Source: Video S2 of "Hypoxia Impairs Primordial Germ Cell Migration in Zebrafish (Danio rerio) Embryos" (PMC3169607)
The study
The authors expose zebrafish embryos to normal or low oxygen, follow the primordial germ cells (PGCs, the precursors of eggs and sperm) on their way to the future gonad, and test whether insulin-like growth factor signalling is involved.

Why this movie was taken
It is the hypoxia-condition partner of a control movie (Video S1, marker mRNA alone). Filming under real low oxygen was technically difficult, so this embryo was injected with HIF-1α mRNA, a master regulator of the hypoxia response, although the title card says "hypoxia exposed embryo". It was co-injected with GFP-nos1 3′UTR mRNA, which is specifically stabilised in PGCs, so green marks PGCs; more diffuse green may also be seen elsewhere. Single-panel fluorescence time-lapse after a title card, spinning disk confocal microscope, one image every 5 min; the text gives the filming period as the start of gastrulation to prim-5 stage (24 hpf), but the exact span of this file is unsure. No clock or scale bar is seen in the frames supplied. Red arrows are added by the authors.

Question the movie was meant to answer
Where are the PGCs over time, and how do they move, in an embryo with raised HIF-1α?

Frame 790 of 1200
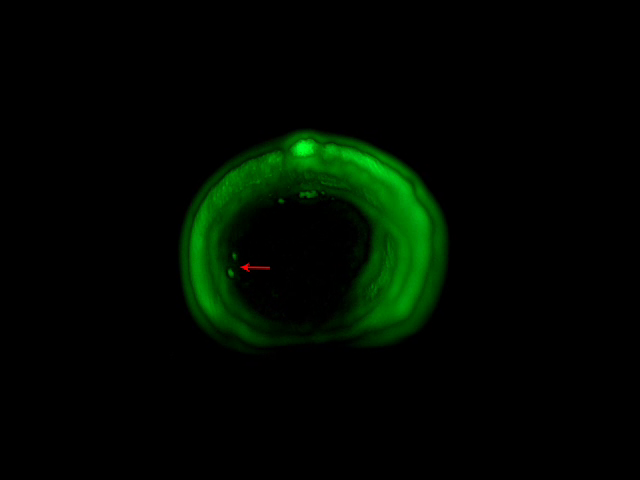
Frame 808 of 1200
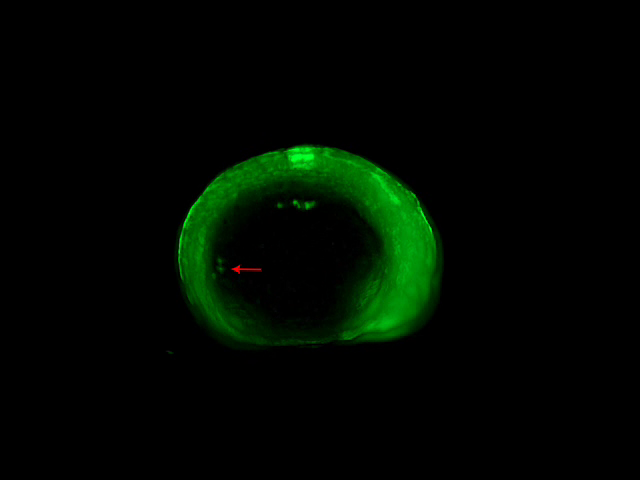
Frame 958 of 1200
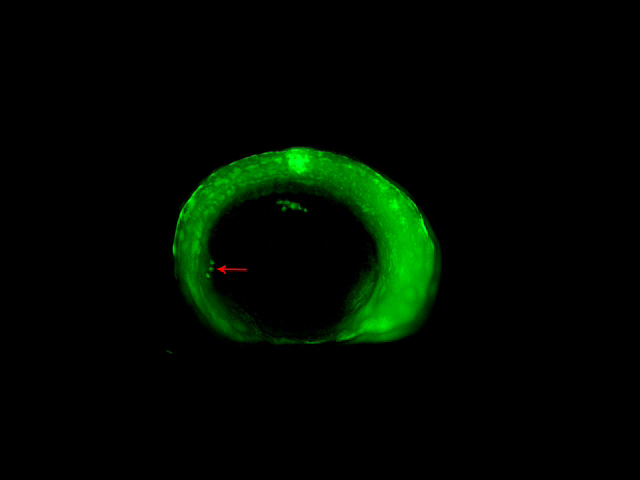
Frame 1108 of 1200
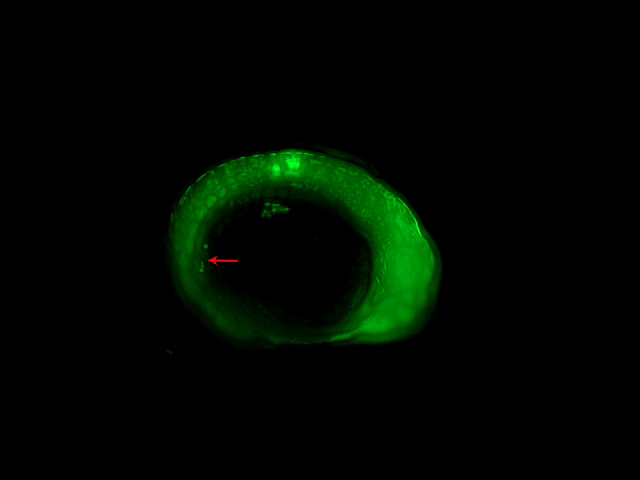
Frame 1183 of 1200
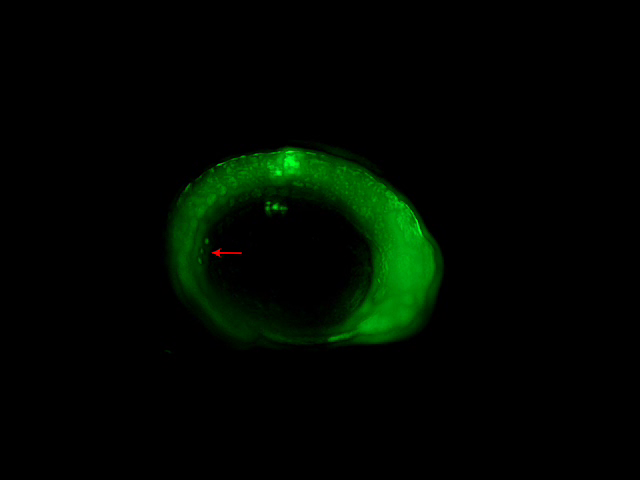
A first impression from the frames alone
The bright trunk block resolves into several rounded spots, so it may hide ectopic PGCs. Seen: the bright spot is present from 115. It looks like a sharp-edged partitioned block at 808, contains several rounded bright spots near 1014, and from 1081 shows two bright parts with dimmer tissue between them. The rounded spots look roughly comparable in size to the PGCs below. Inference: these could be PGCs lodged in dorsal trunk tissue, a clone of somatic cells that inherited more mRNA, or one or two bright somites. If they are PGCs, the visible count misses a whole ectopic group, and the answer to where the PGCs are would change. Known: injected mRNA can be inherited unevenly, so a somatic clone remains the simpler reading.

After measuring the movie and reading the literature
A bright trunk block, probably somatic, not proven
In one HIF-1α-injected zebrafish embryo, a bright green block in the back shows two unequal parts in the last eight images and is carried along with the trunk; it is more likely a patch of body tissue holding extra marker than a group of stray germ cells, but this movie cannot rule out germ cells inside it.

No test available in this file can establish what cells the bright block contains. Germ-cell staining, optical sections and a control-3′UTR reporter are all missing, and the one size test I relied on at first failed its control.

What is seen, in one embryo: a bright body lies in the dorsal trunk from the first image and is a straight-edged block by frame 809. In 8 of 8 images from 1053 to 1185 it has two unequal parts, 13-21 px apart. Weaker two-peak profiles also occur at 829, 959 and 1015, so the split has no clean start.

Rounded maxima exist inside it, but what they mean is unclear. Only 11 of 70 are germ-cell-sized, against 42 of 88 in the germ cell cluster. That looked like evidence against germ cells until I planted synthetic ones: inside the block only 33 of 504 measured as germ-cell-sized, against 375 of 504 in plain trunk. The block is too bright, clipped and crowded for the test. Germ-cell-sized maxima are also found elsewhere in the trunk in 21 of 21 images, so they are not evidence for germ cells either. A refocus step at 807 and changing clipping contribute to the impression of a block resolving.

Up to 997 the block shifts 5.3 px, close to the trunk on either side (4.1 and 3.8), while the germ cell cluster shifts 12.8; a centroid measure agrees (6.4 against 14.3). Later texture matches are less stable, and in one interval the block lags the trunk. Trapped germ cells would also be carried.

I still favour somatic tissue, at about 68%. The body is compact and straight-edged, its area is many times that of a germ cell, the whole trunk is as bright as germ cells here, the paper's Fig 3D shows bright trunk muscle, and its ectopic germ cells are separate dots. The control has a dimmer patch above its germ cells in 7 of 7 sampled frames, though that could be far-side germ cells or scattered light. Tissue type and uneven mRNA inheritance are inferred. Germ cells as all or part of the block remain possible: about 12% each.

The paper does not mention the block in the text read or show it in any figure. The nearest opened work explains why such markers can light somatic cells if clearance is incomplete. What is left is one unexplained block and a caution: here, green in the trunk is not enough to call a germ cell.

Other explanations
1) Ectopic PGC group lodged in dorsal trunk: about 12%. For: maxima in the block include 11 of 70 PGC-sized; planted PGCs would look equally broad; block excess over trunk is of the order of PGC signal; dorsal-caudal ectopic PGCs are reported. Against: compact, tall, straight-edged block; published ectopic PGCs are discrete dots; area would need many PGCs.
2) Mixed: somatic patch with one or a few PGCs in or beside it: about 12%. For: one spot at (277,158) to (270,161) is found in 9 of 9 images 885-1035, FWHM 4.5-5.4 px in 7 and 6.4-7.4 in 2. Against: it drifts about 8 px, close to the block (7.8) and a little more than trunk (about 5.6), not as far as the PGC cluster (13.8); other PGC-sized trunk spots are common.
3) Far-side PGC cluster or scattered light: about 5%. For: same axial level; control patch lies above its PGCs. Against: sharp, clipped, brighter than near PGCs, at the dorsal edge from the start, does not follow the near cluster.
4) Debris or dying tissue: about 3%. For: dorsal bulge to 10.3 px at 791. Against: 1.5-4.3 px after refocus; persists.
Imaging effect: refocus, gain and clipping contribute to the appearance of 'resolving', whatever the identity.

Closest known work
Nearest opened: PMC2759513 (passages). Same: unlocalised germ plasm mRNA enters somatic cells, and nanos1/tdrd7 3′UTR messages are repressed there by miR-430, so PGC contrast depends on somatic clearance; it used a co-injected DsRed control, the control missing here. Differs: a tdrd7 reporter, barely detectable in soma at 24 hpf, no local bright patch. PMC3169607 (opened): same movie and marker, reports ectopic PGC dots, not the block. PMC13260924 (opened, passages): ectopic PGCs embedded in muscle, after cxcl12a knockdown with transgenic markers; shows the germ-cell reading is possible. PMC4022452 (opened, passages): midline-crossing neural divisions give mirror-symmetric daughters; no PGCs. PMC4038371 (search result only): gfp-nanos mRNA and PGC distribution. Left as new: only one unreported bright block in one embryo, identity unknown. No paper found describing it (searches 18-20, 27-29, 32).

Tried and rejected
Spot width as evidence against PGCs: withdrawn, since only 33 of 504 planted PGCs in the block measured <=6 px. PGC size as evidence for PGCs: rejected, such maxima occur across the trunk in 21 of 21 images. Brightness: rejected, clipped and additive. Angular scan of the control: picked up PGCs; replaced by a masked, depth-matched measure, dropping frames 751 and 871 where the point lay at the PGC margin. Early segmentation at 191, 209 and 341-397 failed and is not used. Block centroid after 1053 is not used: the mask floods to the window edges. Cumulative motion to 1185 (block -12.4, trunk -10.9 and -9.4, PGC -22.7) includes a 3-6 px jump at 1053, so the claim rests on the span to 997. Texture matching (block r 0.50-0.76, trunk 0.79-0.90, PGC 0.68-0.83; a check, with some PGC shifts at the search limit; repeated wider) does not separate the readings. The 10-px dorsal bump at 791 is not treated as anatomy.

